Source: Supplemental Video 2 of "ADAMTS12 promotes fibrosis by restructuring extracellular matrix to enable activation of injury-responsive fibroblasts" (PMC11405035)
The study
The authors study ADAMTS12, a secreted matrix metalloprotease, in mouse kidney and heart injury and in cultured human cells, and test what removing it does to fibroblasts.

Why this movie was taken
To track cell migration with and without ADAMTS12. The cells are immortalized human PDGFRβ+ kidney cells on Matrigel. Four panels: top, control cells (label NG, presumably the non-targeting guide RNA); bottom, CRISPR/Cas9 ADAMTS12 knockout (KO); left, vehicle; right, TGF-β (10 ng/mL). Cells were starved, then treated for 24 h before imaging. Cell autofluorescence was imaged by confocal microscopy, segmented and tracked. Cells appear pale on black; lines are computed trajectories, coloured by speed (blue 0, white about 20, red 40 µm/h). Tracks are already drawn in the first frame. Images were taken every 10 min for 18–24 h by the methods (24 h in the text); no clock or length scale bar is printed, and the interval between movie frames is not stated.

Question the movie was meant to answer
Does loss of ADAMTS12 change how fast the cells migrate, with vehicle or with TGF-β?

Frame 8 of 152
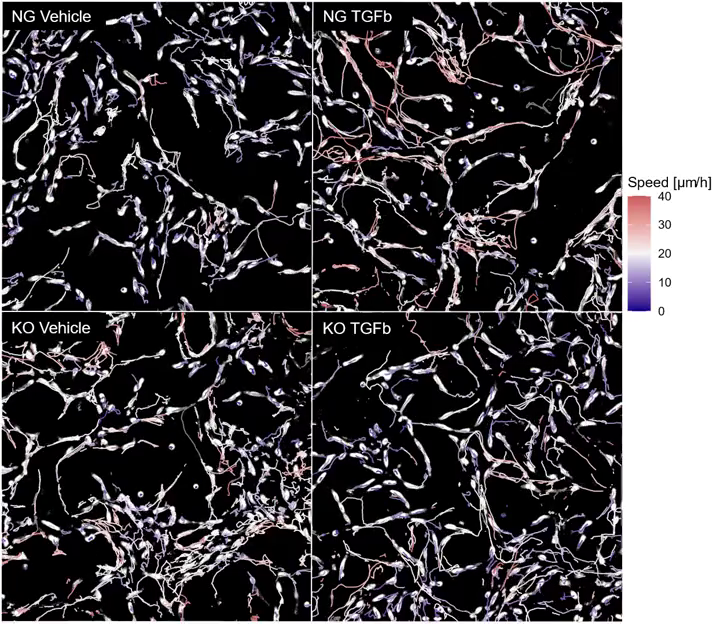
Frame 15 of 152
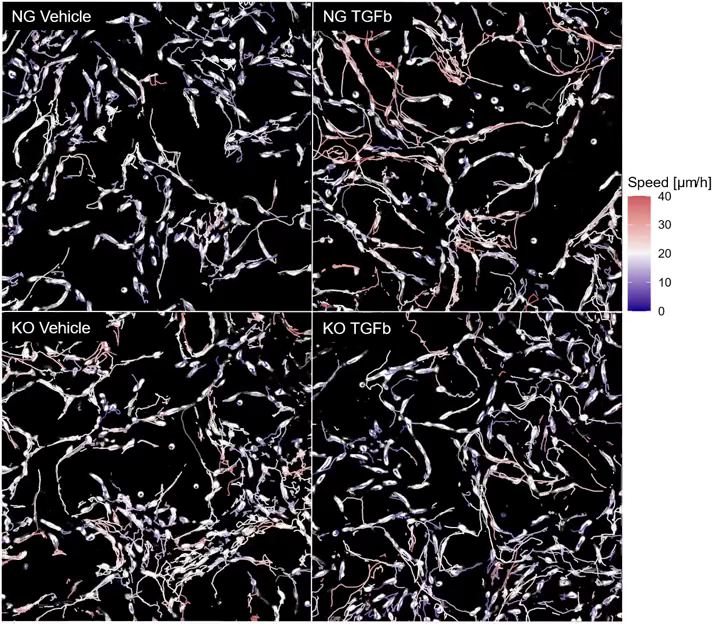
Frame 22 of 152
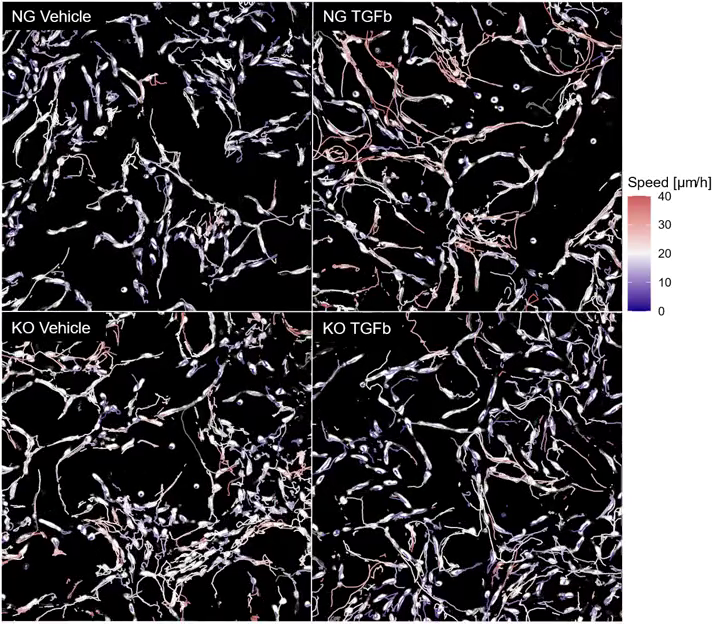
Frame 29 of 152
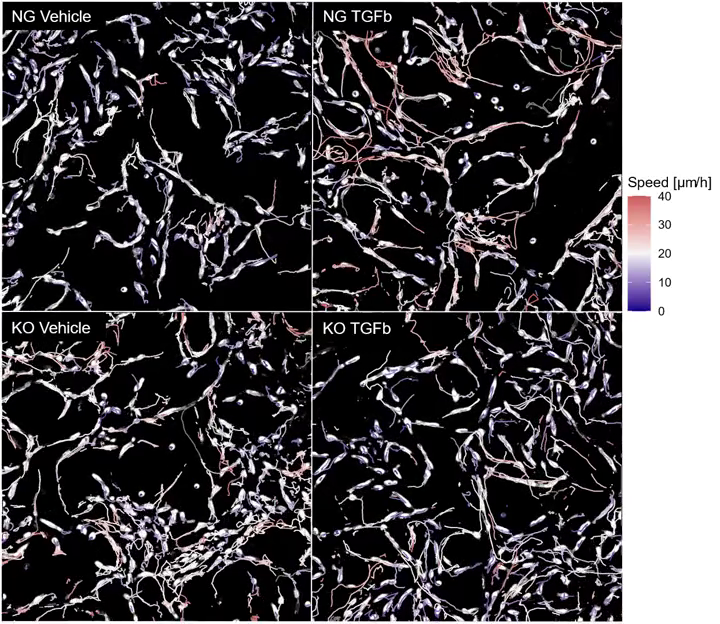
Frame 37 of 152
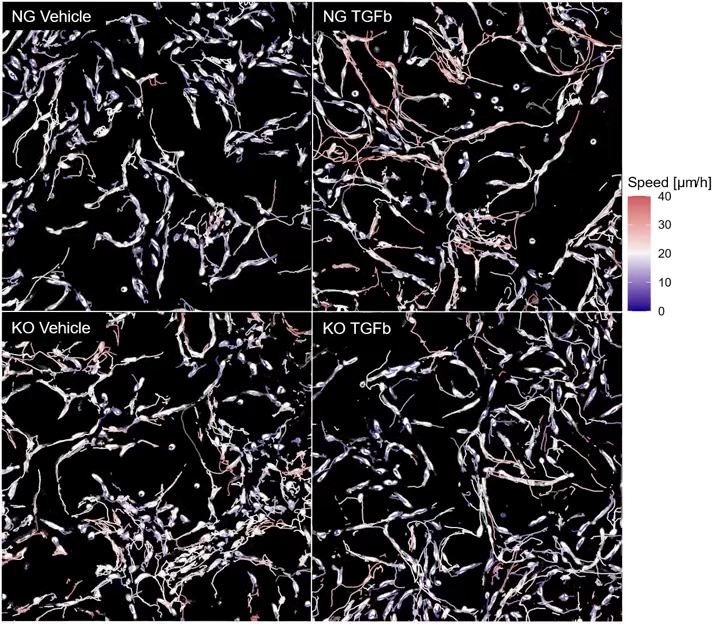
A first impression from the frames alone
TGF-β seems to prevent a slow-down in controls rather than raise their speed from the start. Early body motion overlaps and control vehicle is at least as active as TGF-β controls, although all cells have already had 24 h of treatment. By the last five hours motion is about 43% of its early level in control vehicle and 60% in TGF-β-treated knockouts, but 76% in TGF-β controls and 81% in knockout vehicle. A single mean speed would hide this. Inference: the variable that differs may be endurance of motility (matrix build-up, contact, nutrient use), and both TGF-β and knockout alone preserve it while the combination does not.

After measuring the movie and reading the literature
Speed gap between cultures grows during imaging
In this one movie, with a single field per condition, the control cells without TGF-β lose more than half their crawling speed over about 19 hours while the other three cultures lose less, so most of the speed difference that the paper averages appears late.

What is missing comes first: there is one field per condition, the other movie is cardiac ultrasound, and no replicate of the time course can be examined. What follows is firm for these four fields and uncertain beyond them.

The paper asks whether loss of ADAMTS12 changes how fast human PDGFRβ+ kidney cells crawl, and reports one average speed per field: TGF-β speeds controls, knockouts are faster without it, and TGF-β does not speed knockouts (Fig. 5E). The movie adds timing.

Frame 118 restarts the recording, leaving 115 distinct images, about 19 hours at the stated interval. I removed the painted tracks and followed cell bodies, with 447 to 517 tracks per panel. From the first to the last fifth, control vehicle kept 0.44 of its speed, TGF-β control 0.70, untreated knockout 0.81 and TGF-β knockout 0.62. Optical flow, mask turnover and other linking distances agree. Slowing was seen in 25 of 25 image blocks of control vehicle, 16 of 23, 17 of 23 and 23 of 25 of the others.

Among controls, TGF-β cells were 1.12 times as fast early (0.97-1.28) and 1.83 times late. The genotype-by-treatment interaction went from 1.22 (0.97-1.53) to 2.67 (2.18-3.28). So most of the published pattern emerges during imaging here.

Several measurements go against the first reader's wording. TGF-β does not prevent slowing. A small early TGF-β lead is possible. Knockouts with TGF-β were already slower than TGF-β controls at the start (0.76). Their decline is not separable from that of TGF-β controls (1.17, 0.98-1.41) and is milder than in control vehicle (1.39, 1.18-1.65), so 'the combination does not preserve motility' holds only against untreated knockouts.

Drift, intensity loss and a mounting transient do not explain the difference. Immobile objects jitter by only 0.1-0.4 px/h, though control vehicle offered just one and its static pixels also flickered less late. Crowding rises, yet control vehicle slows equally at each neighbour number.

The rest is inference. Whole-run means match the proportions of the replicated averages, which favours a real effect, but averages do not replicate timing. I give a condition effect on run-down 0.45 and well-specific chance 0.40. Endurance, matrix, contact and nutrients are untested.

The migration figures and Supplemental Figs. 6-9 contain no speed-time curve. The nearest work is the source paper; other tracking papers I opened give mean velocity or distance. Plotting speed against time in the authors' replicates would settle it.

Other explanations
1. Well- or field-specific run-down that happens to fall this way: for, n = 1 field per condition; against, blocks within control vehicle agree (25 of 25) and field averages match replicated means. But blocks share one well, so they do not exclude it. 0.40.
2. Crowding or cord formation alone: for, control-vehicle neighbours within 15 px rise 1.54 to 2.09, and at 4 or more neighbours TGF-β control and KO TGF-β keep similar shares (0.81, 0.83); against, at matched neighbour number control vehicle falls to 0.44, 0.48, 0.45, and TGF-β controls crowd too (1.29 to 1.71). Sole cause 0.05; contributor plausible.
3. Handling transient after mounting: against, decline is continuous and the order survives dropping 4 h. 0.05.
4. Focus, drift, jitter or video artefact: against, intensity stable, drift at most 0.05 px/h, no lag-1 jump above 1.35 times local median, immobile isolated objects move only 0.1-0.4 px/h (10 objects). For: pixels under static tracks in control vehicle also flicker less late (4.81 to 2.45; other panels 3.2-3.7 to 2.8-3.4), which passing cells and compression could cause; the one usable immobile object there moved 0.33 then 0.18; the three near-immobile long tracks in three panels roughly halved. These are small against 3.4 px/h. Methods say unfocused images were excluded, so uneven intervals are not fully ruled out. 0.03.
5. Early TGF-β gain and parallel curves in controls: ratio of ratios 1.63 (1.36-1.99) speaks against it for this field. 0.02.

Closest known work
Nearest: PMC11405035 (source, opened). Same movie and experiment; it reports the interaction as time-averaged speed. New here: only when the difference arises, in one field per condition.
PMC11405032 (commentary, opened in passages): repeats the average result.
PMC4343191 (opened in passages): MDA-MB-231 cells imaged for 10 h, 24 h after TGF-β, with distance over time by Smad3 activity. Same: live tracking under TGF-β. Differs: cancer cells, no ADAMTS12, no run-down comparison in the passages read.
PMC5909279 (opened in passages): lung fibroblasts with or without TGF-β1 tracked 12-24 h; mean velocity only.
PMC12524158 (opened in passages): MRC-5 fibroblasts form denser cords on Matrigel at 48 h than at 24 h; no cell speeds in passages read.
PMC8329776 (opened): wound closure only.
PMC8257581 (abstract opening only): cells modify their own environment; a lead, not a test.

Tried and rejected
Raw frame difference as proof of early equality: confounded by body area and flicker. Printed track colours: drawn whole from frame 1, so no timing. Focus, drift, dropped frames, threshold, link distance, immobile-object jitter and crowding were tested and do not account for the main difference. Replay frames 118-152 are not a replicate. No µm conversion, as there is no scale bar. My first wording, that TGF-β and knockout each slow the decline, was dropped: it claims cause from one field each. That the combination fails to preserve motility was narrowed. Searches found no time-resolved report; they match titles and abstracts only.

